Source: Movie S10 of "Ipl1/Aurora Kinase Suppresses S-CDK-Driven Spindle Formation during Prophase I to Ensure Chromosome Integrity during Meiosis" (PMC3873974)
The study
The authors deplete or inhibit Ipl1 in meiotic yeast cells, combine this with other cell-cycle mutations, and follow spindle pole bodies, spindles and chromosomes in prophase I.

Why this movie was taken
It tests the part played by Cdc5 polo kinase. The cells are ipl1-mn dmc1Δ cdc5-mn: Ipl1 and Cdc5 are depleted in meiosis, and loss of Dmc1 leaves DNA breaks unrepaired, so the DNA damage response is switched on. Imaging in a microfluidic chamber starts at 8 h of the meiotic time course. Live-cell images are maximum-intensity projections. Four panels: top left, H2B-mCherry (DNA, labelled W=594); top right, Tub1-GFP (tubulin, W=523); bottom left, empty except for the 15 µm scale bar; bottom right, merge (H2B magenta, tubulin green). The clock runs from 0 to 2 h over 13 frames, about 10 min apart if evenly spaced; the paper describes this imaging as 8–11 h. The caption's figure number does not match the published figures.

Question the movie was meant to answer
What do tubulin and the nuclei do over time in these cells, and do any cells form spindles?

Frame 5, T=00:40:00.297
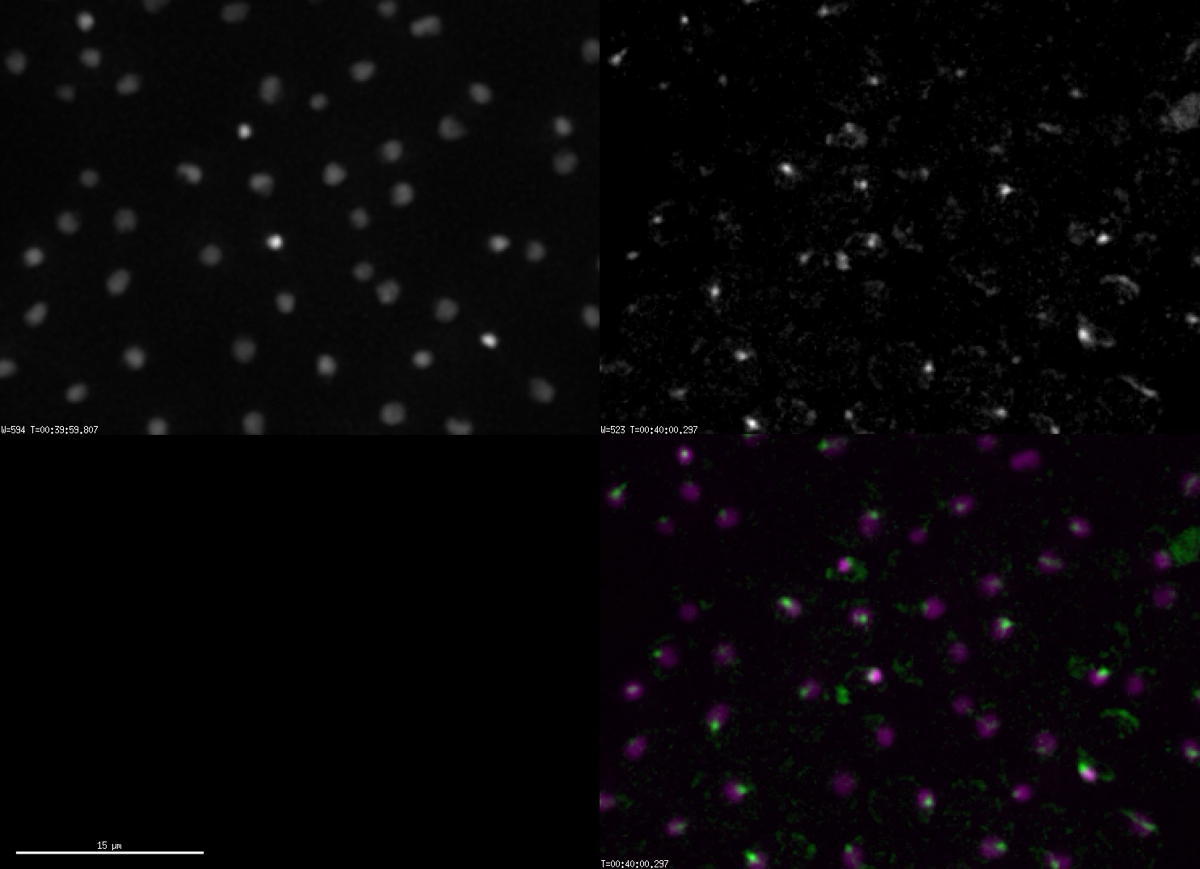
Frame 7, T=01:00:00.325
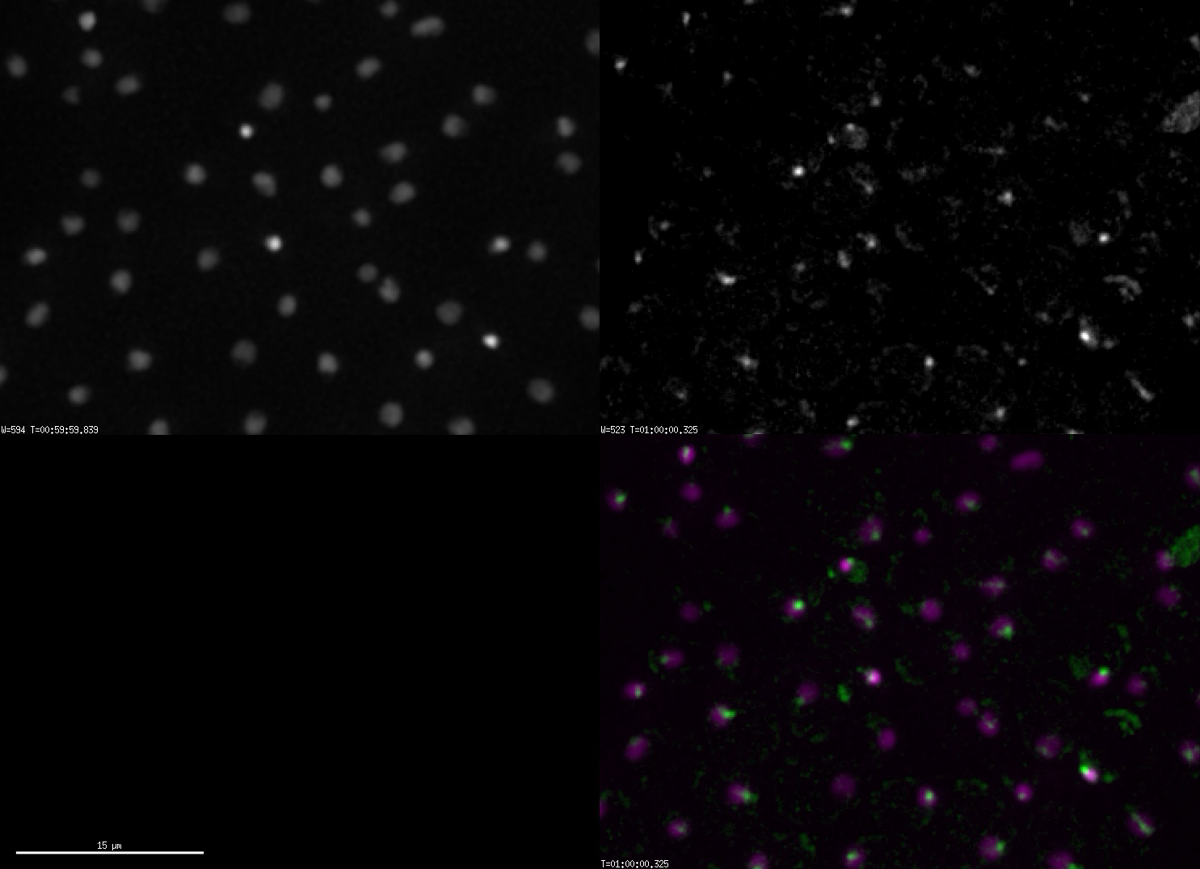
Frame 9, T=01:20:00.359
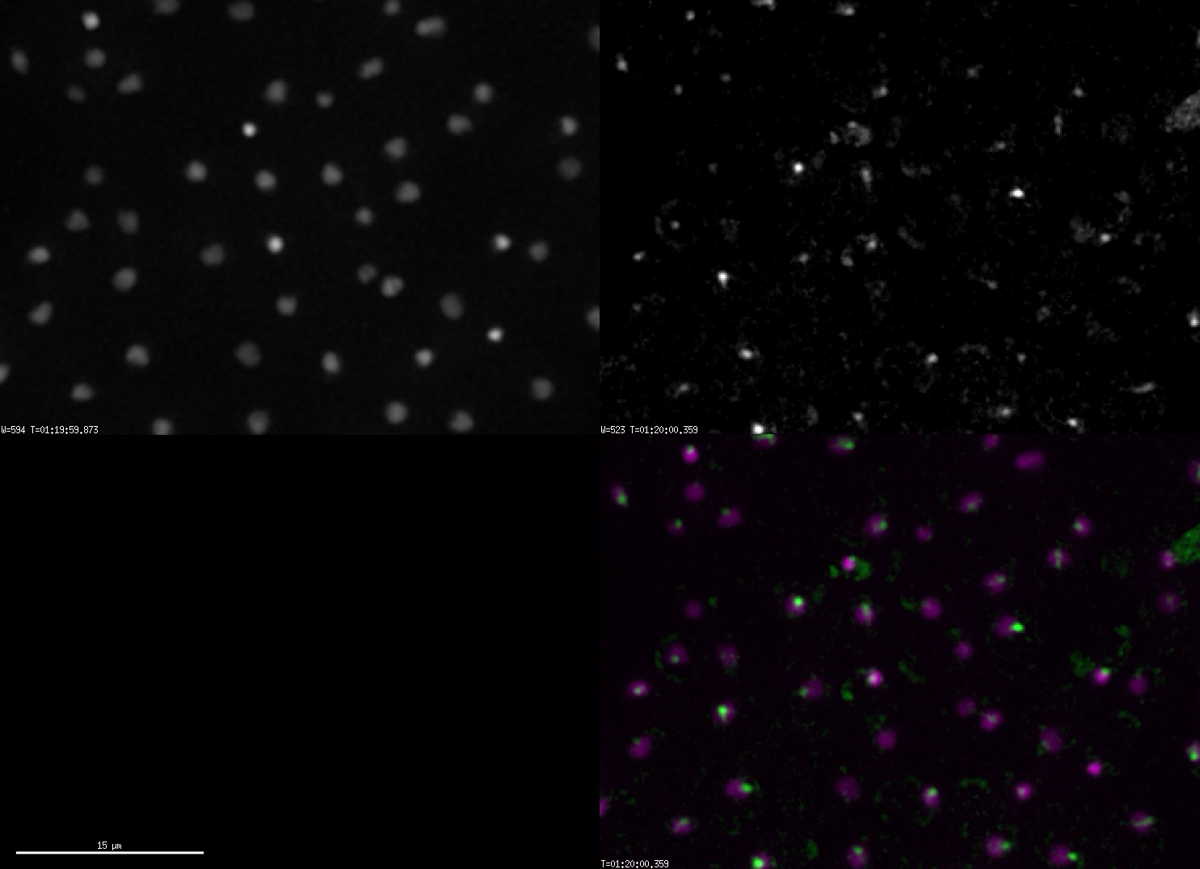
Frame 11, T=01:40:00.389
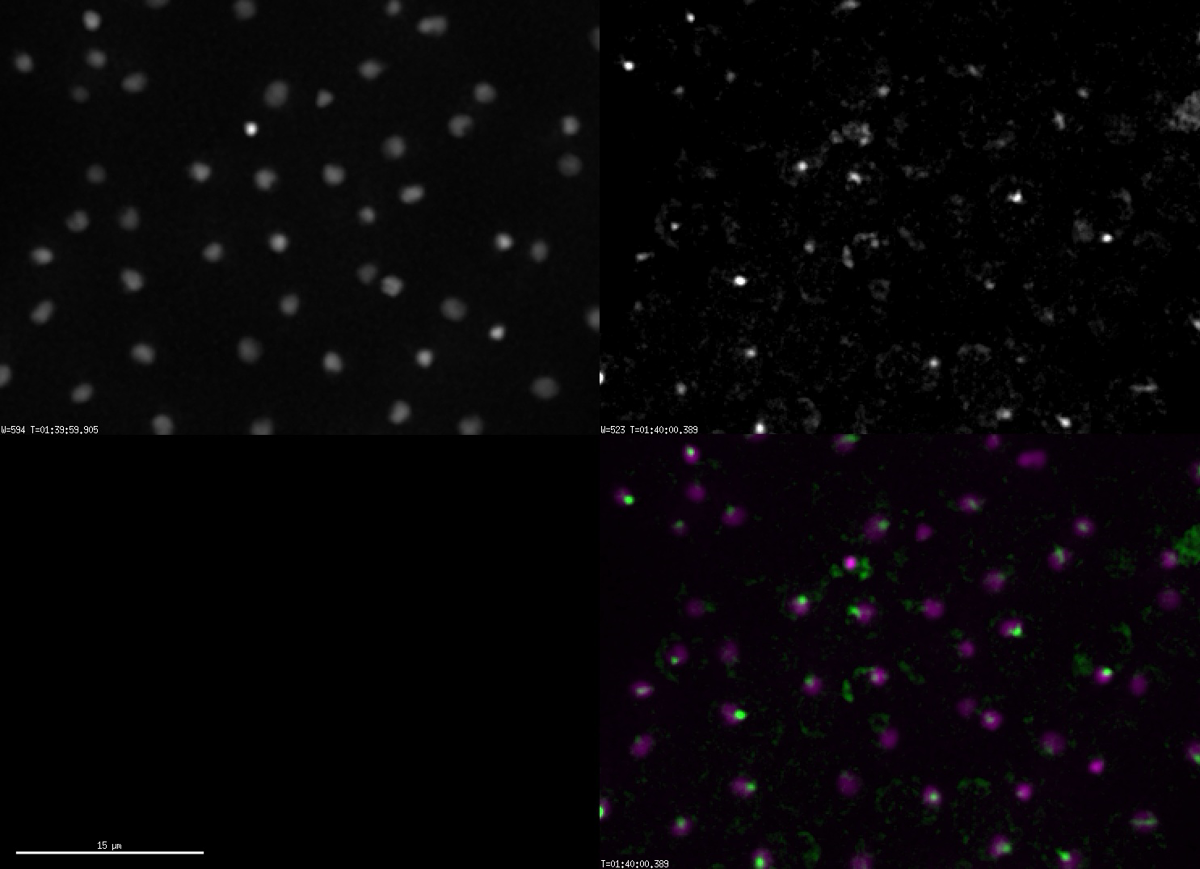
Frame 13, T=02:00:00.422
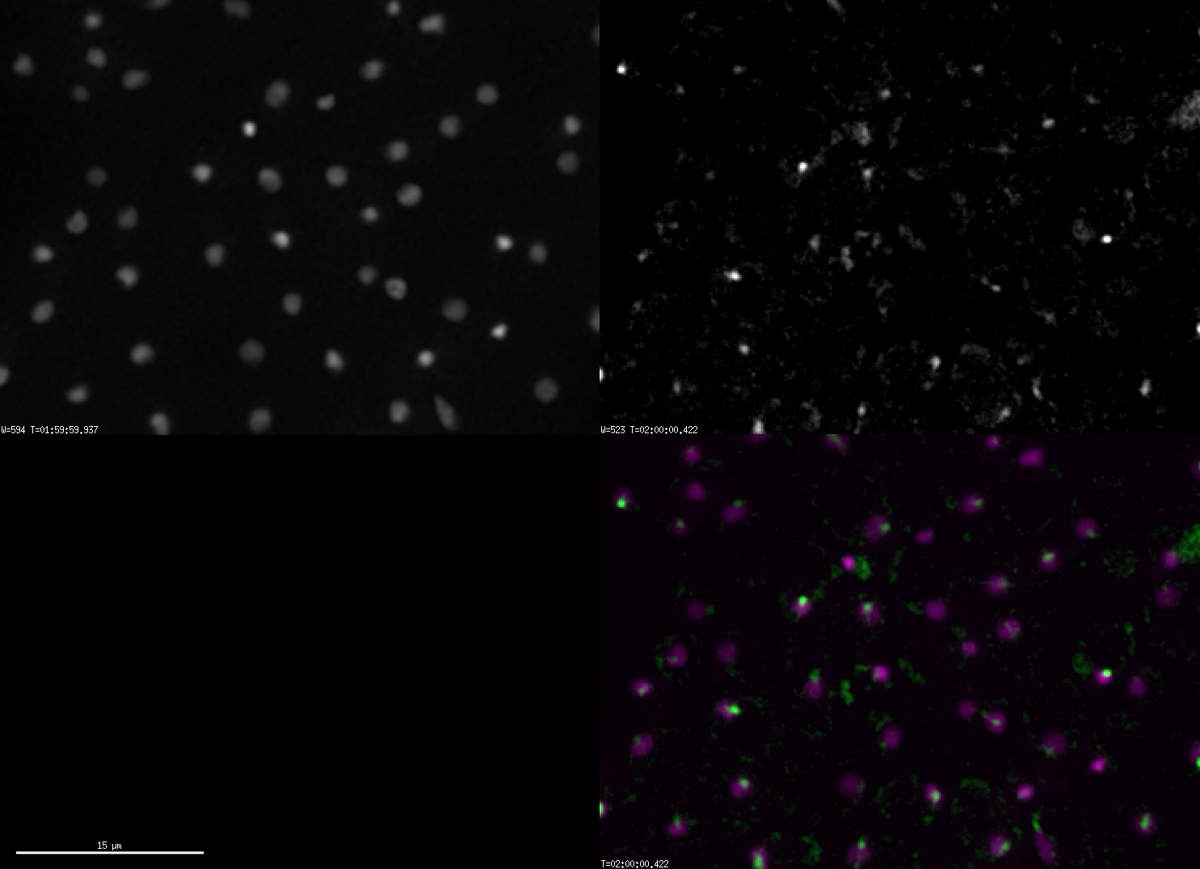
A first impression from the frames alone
A whole nucleus moves and is drawn into a taper behind a leading Tub1 streak late in the arrest. Between 110 and 120 minutes one H2B mass shifts by more than 2 µm and becomes a pointed form about 2.6 µm long, with a Tub1 streak of 1.5–2 µm beyond its leading tip. It stays one mass. The geometry suggests force applied at the poles in the nuclear envelope, with chromatin trailing. Cytoplasmic microtubule pulling is one guess. Actin-driven motion, known for yeast prophase nuclei, is another, and passage through a bud neck or an abortive spindle also fit. Such a large deformation in a checkpoint-arrested nucleus is not explained by the background. The nucleus lies near the edge and the event is seen in the last step only.

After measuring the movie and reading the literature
Arrested yeast nucleus stretches behind a microtubule streak
In one arrested meiotic yeast cell the whole nucleus moved about two micrometres within its unmoved cell in ten minutes and was caught teardrop-shaped, with a microtubule streak ahead of its pointed end; what pulled it was not tested.

Yeast nuclei in meiotic prophase are restless: chromosome ends are tied through the nuclear envelope to actin cables, and the envelope is pulled out of shape. The question is whether this nucleus, in a cell depleted of Ipl1 and Cdc5 and lacking Dmc1, does something beyond that. The cause could not be tested here, and the one movie-wide test of pole-led motion found no significant effect in any of six movies.

The event itself is real, in one nucleus. Between 110 and 120 min it moves about 2.3 µm, while the median step in the movie is 0.12 µm. It becomes a 2.6-2.8 µm body of aspect ratio 2.2, and its H2B total matches its earlier unclipped frames, so it is the whole mass. A Tub1 streak 1.8 µm long continues the line of the point, mostly beyond the DNA. The haze outlining the cell does not shift, so the nucleus moved within the cell. The frame 12 nucleus is cut by the image edge, so the distance is approximate. What appears to be the same nucleus is stretched with a Tub1 streak at a tip at 10 min, and takes a similar step by 20 min, about 50° off that direction. These are the only 2 of 504 steps above 1.2 nuclear diameters.

Elongated nuclei with an external streak make up 9 of 101 nucleus-frames in the same genotype at 12 h (S12), 1 of 144 in ipl1-mn dmc1Δ (S7), and 0 of 224 in three movies with Ipl1. Only S12 stands out. Its hits are not independent cells, may include spindles, and its 12 h control was not opened. Controls with Ipl1 also show stretched nuclei with Tub1 at a tip, and at face-value scale ndt80Δ nuclei take steps as large. I therefore make no claim about Ipl1.

For this nucleus I favour pulling through cytoplasmic microtubules, a little under even odds. Actin-driven motion with the pole as bystander is close behind, then an early spindle. 

The paper scores spindle or dot and mentions nuclear deformation only as an effect of spindles. Nozaki et al. 2021 describe rare whole-nucleus motion and actin-linked deformation in normal prophase. What is left as new is one such nucleus with a Tub1 streak ahead of it. A ten-second series with a pole marker, with latrunculin or dynein loss, in ipl1-mn and control cells would decide.

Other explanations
(1) Actin/Myo2 telomere-led prophase motion, with the SPB merely at that end: ~35%. For: established in yeast prophase, actin cables form near the SPB; Ipl1-positive controls have elongated nuclei with a Tub1 dot at a tip, and at face-value scale S3 (ndt80Δ) has 20 steps over 1.5 µm, up to 2.87 µm. Against: after normalising to nuclear diameter, no linked step above 1.2 diameters in S9 (0/531), S6 (0/106) or S3 (0/609), with 2/504 in main, 4/437 in S7 and 3/389 in S12; but that test capped links at 2.1 diameters, which drops a 3.04 µm link in S6, not inspected and possibly a mis-link between clustered cells. (2) Early or abortive spindle in a chromatin-poor extension: ~15%. For: 5% spindles in this strain at 8-11 h, about a quarter at 12 h; a small Tub1 spot on the trailing flank could be a second pole. Against: most of the streak is beyond the DNA, and the spot is as dim as background specks. (3) Bud-neck passage, ~2%: a rounded outline and no bud, but no bright field. (4) A neighbour's streak at another depth, ~2%: would need chance collinearity. (5) Cell displacement or drift, ~1%: tested and rejected.

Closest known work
Nearest opened: PMC8656277 (Nozaki 2021; passages). Same: yeast meiotic prophase, nuclear envelope deformation, and a section headed 'Whole Nucleus Motions Occur but Are Rare', citing Conrad 2008 for whole-nucleus movement and Koszul 2008 for long actin-mediated protrusions. Differs: no Ipl1/Cdc5 depletion, force assigned to actin. What is left as new: one such nucleus seen with a Tub1 streak beyond its tip in ipl1-mn dmc1Δ cdc5-mn cells. PMC2533701 (Wanat 2008; passages): telomeres and envelope move with nucleus-hugging actin cables near the SPB. PMC2533704 (Kosaka 2008; passages): irregular wild-type and round csm4 prophase nuclei. Not opened, abstracts only: PMC3983083 and PMC6080947 (cortical dynein pulls astral microtubules in mitotic budding yeast) and PMC3382715 (microtubule-driven prophase movement in fission yeast). Koszul 2008 and Conrad 2008 were not found in the searches.

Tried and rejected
Cell displacement and drift: rejected. Nuclear fragment: rejected by conserved H2B total. 'Nuclei move toward their Tub1 focus': not supported in any of six movies; a first version was biased by shared centroids and discarded. Tub1 peak at or beyond a tip of elongated nuclei does not separate genotypes: main 3/24, S9 4/33, S6 4/29, S3 3/139, S7 12/140, S12 25/105. External Tub1 length over all nuclei overlaps: p99 main 0.60, S7 0.70, S12 0.74, S9 0.43, S6 0.42, S3 0.67 µm; S3 separates only after size normalisation, and its scale bar gives implausibly large nuclei. An Ipl1-wide claim made in my first draft is withdrawn: nucleus-frames are not independent cells, and S11 was not opened. Not examined further: the AR 1.8-2.0 object at (427,26) in main and the long S6 link.

